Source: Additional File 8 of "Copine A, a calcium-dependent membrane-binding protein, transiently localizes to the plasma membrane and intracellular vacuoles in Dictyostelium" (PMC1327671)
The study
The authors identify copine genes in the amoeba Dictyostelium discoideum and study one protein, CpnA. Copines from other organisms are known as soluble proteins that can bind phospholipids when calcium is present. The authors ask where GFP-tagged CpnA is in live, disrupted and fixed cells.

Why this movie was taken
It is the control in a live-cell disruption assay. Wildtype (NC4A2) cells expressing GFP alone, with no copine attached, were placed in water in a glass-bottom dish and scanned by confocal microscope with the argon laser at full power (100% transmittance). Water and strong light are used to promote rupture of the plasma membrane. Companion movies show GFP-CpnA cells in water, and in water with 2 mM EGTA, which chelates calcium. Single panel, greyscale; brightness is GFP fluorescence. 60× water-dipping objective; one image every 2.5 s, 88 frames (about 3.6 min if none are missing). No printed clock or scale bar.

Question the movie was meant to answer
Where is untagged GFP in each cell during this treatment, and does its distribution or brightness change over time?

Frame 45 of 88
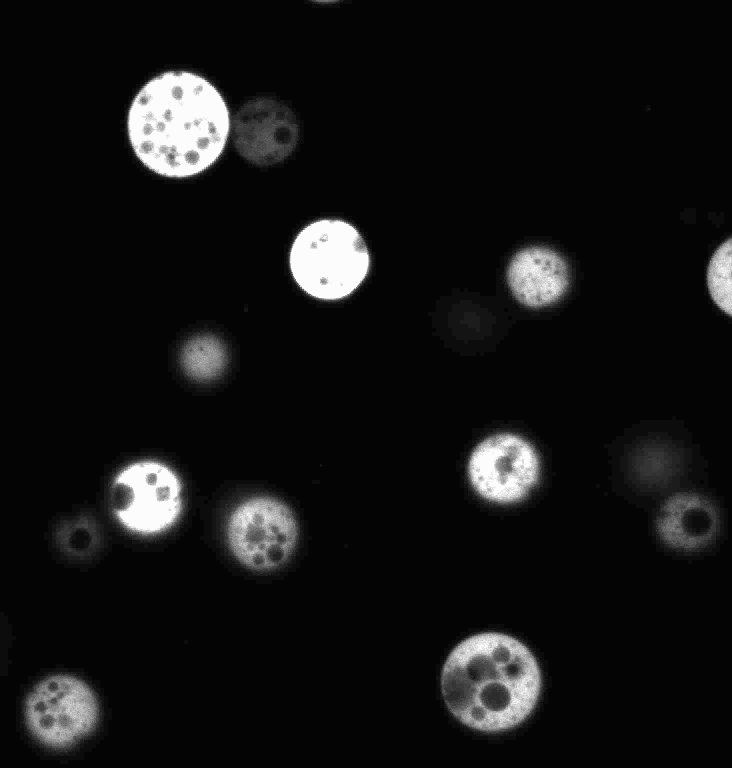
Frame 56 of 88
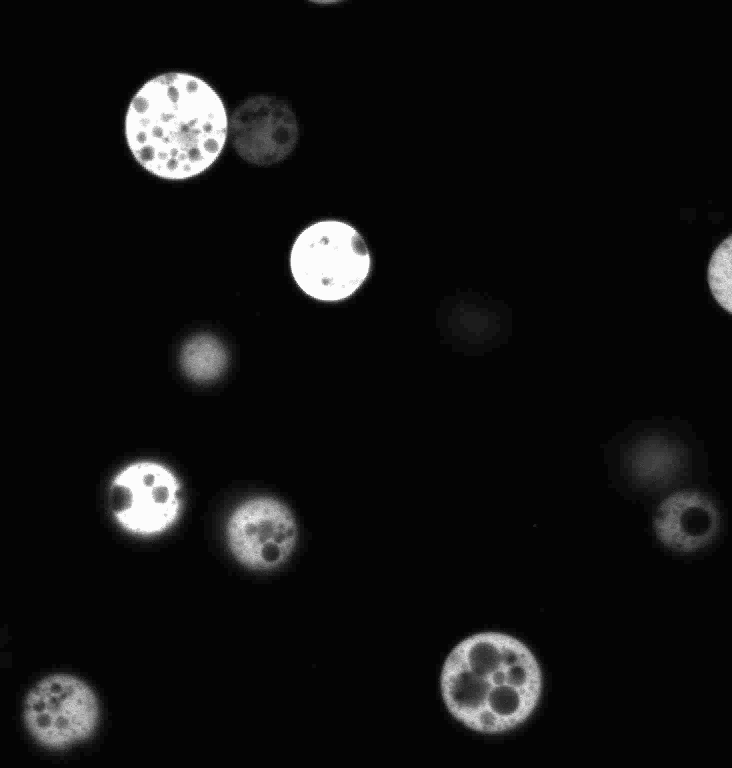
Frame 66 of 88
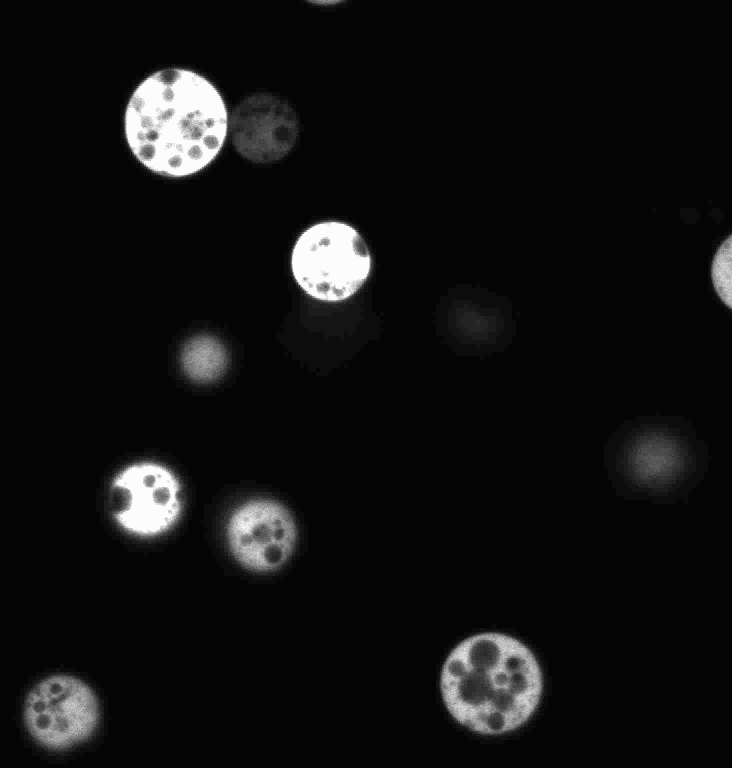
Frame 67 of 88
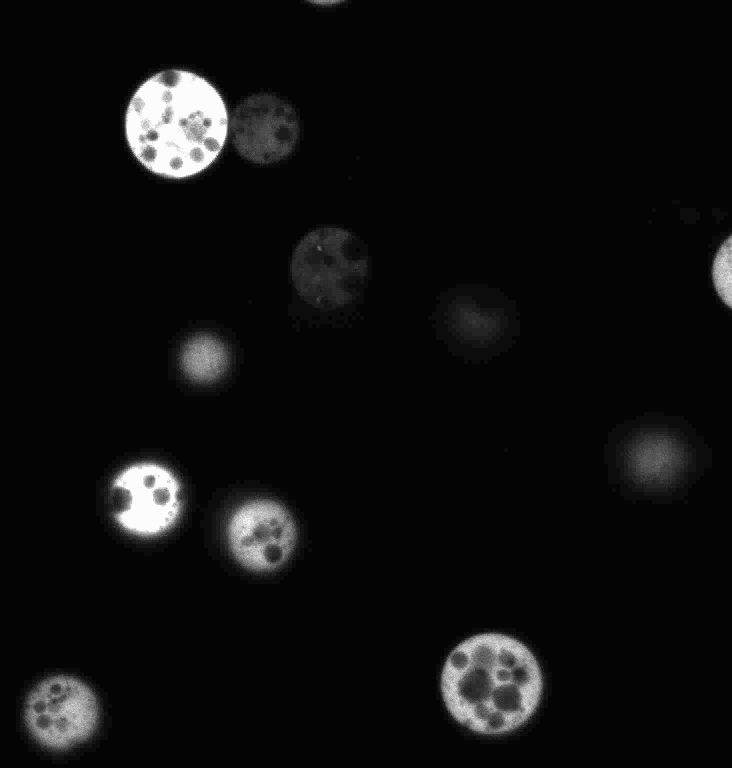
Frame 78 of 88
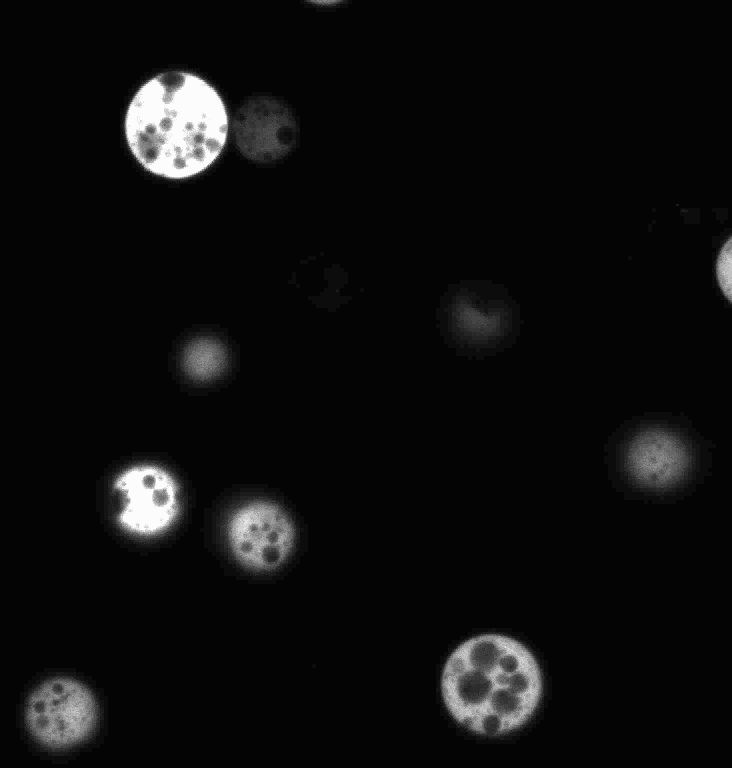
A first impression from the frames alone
One-sided GFP plume and a band of vacuoles at the breach: either vacuole gathering at a wound, or a rupture caught mid-scan as the beam crossed the cell. Seen: in frame 65 the cell is bright and outlined normally. In frame 66 most of the body is still saturated, haze lies only on one side, and a row of dark spots lines that edge. In frame 67 the whole cell is a dim ghost. Known: vesicles can gather and fuse at membrane wounds in other cells. Inference A: vacuoles are pulled or recruited to a local breach within one interval. Inference B: the membrane failed while the laser was on this cell, so rows scanned first look intact while later rows show falling GFP, unmasked vacuoles and the plume. B would be a useful clue that the beam itself triggers rupture, because the beam is on any one cell for only a small part of each frame.

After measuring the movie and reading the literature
Bursting amoeba leaks from one side
One amoeba, swollen in water under strong laser light, spills its fluorescent protein from its lower edge just before it empties; the picture may be a burst caught partway through a scan, and neither vacuole gathering at a wound nor a burst triggered by the passing beam is supported.

The assay swells GFP-expressing amoebae in water under full laser power until they burst. The flagged cell does what the reader described. In frame 65 it is a saturated disc. In frame 66 the body is still bright, but haze lies only below it (+10.3 levels south, 0.0-0.1 elsewhere) and dark spots line the lower edge. In frame 67 it is a ghost.

Haze appears from about row 284. Inside the cell almost nothing changes above that row, while below it the depth under saturation jumps, from 0.7 to 54.0 in rows 288-291. A shared starting row is what a rupture during a top-to-bottom raster would give. This is one cell, and an inference: I found no stated scan direction, pixel tests for it were uninformative, and saturation could hide loss higher up. Haze is still only below in frame 67, so a low breach alone could look similar.

Movie 7 (EGTA) has one similar cell in 22 listed ruptures: in frame 25 the top is nearly unchanged and the lower part has collapsed, and in frame 26 it is a ghost. Its boundary is oblique, which counts against a clean scan split.

Does the beam trigger rupture as it passes? Not on this evidence. Split images should then dominate, yet I found 1 of 19 and 1 of 22, no more than chance allows. Top-intact/bottom-lost asymmetries were 0, 2 and 0 in the three movies, against 1, 2 and 2 for the reverse. Other plumes point west, east or upward. The authors' view that light damages cells cumulatively stands.

Are vacuoles recruited? Not shown. One spot, present since at least frame 58, shifts about 6 px towards the edge and looks larger, and two small ones appear. Falling brightness alone would unmask spots. I then tracked vacuoles in 15 plume cells. Of 12 with a match, 8 had one move more than 5 px towards the plume, but 4 had one move as far away; no tracked vacuole moved that far just before. So bursting disturbs vacuoles, but neither pull towards the breach nor repair is established. Published Dictyostelium work argues that wound plugs are made of new vesicles rather than carried ones.

The source paper reports bursting and GFP loss, and Fig. 5C shows other cells vanishing, but not this plume or split. Expulsion of cytoplasm from a wounded Dictyostelium cell is known. This is real but ordinary, useful mainly as a warning that one confocal frame can mix before and after. Unsaturated, fast imaging with a vacuole membrane marker and a recorded scan direction would decide.

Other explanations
1. Local leak that opened before the scan reached the cell, its loss hidden by saturation (about 35%). For: other plumes point W (frame 84), E (frame 87) and N/E (frame 30), and partly emptied bodies often dim evenly (frame 87: 0.44-0.55 in six bands). Against: the row-284 onset.
2. Active vacuole recruitment to a wound (about 5%). For: the lower spot moves about 6 px to the edge and looks larger; of 12 plume cells with a trackable vacuole, 8 had one move more than 5 px towards the plume. Against: 4 of those 12 had one move more than 5 px away, 3 of them in the 8; 12 vacuole moves split 8 to 4, which chance can give; before the event no tracked vacuole moved more than 5 px. The flagged cell empties within one frame.
3. Passive outflow carrying vacuoles: not excluded, not established. Best case, movie 7 frame 32 in EGTA: one vacuole moves 15.5 px towards the plume, but two others in the cell move 4.5 and 2.8 px away.
4. Rupture triggered as the beam passes (about 5%). Split images: 1 of 19 hand-listed ruptures in the main movie (by eye; the metric misses this saturated cell) and 1 of 22 in movie 7. Chance alone allows up to about 2 per movie, since a cell covers 10-12% of rows. Top-intact/bottom-lost asymmetry above 0.2: 0 of 16, 2 of 22, 0 of 27 (one of the two is an edge cell losing more to the right); the reverse: 1, 2, 2.
5. Compression, drift or splice (under 3%): stable before, local, many grey levels.

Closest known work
Nearest: PMC4197445 (opened, passages): Dictyostelium cut with a microneedle; dye leaks for about 3.5 s, and without calcium 82% of cells fail to repair and rupture, with cytoplasm expelled. Same local leak and expulsion; differs in trigger. Left as new: only a possible mid-raster snapshot of such a rupture.
PMC1327671 (source, opened): same movie; GFP loss on bursting; no plume or split reported.
PMC5964096 (opened, passages): laserporation; 2 µm wounds rupture most cells at once. Differs in deliberate focal wounds.
PMC7226253 (opened, passages): argues wound plugs come from vesicles newly made at the wound, not carried from elsewhere.
PMC6048903 (opened, passages): copine follow-up; nothing on rupture plumes found.
PMC4197780 (vesicle swell-burst cycles): listing only, not opened.

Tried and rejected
Back-dating ruptures from residual fluorescence: loss is not a single exponential and the floor is clipped. Scan axis from pixel correlation (x 0.90, y 0.87) or from row-mean against column-mean variance (main 7.3/6.7; movie 7 9.4/6.8 from only 12 patches; movie 6 8.9/9.0): uninformative. Automated plume finder (6, 32 and 20 components, not cells): neighbours contaminate it. Vacuole tracking: matches after rupture may pair different vacuoles, and three of the 15 cells had none matched. My first draft leaned on one vacuole in movie 7 as evidence of flow; the full count weakened that. Literature searches found no mid-scan rupture report; not proof of absence.

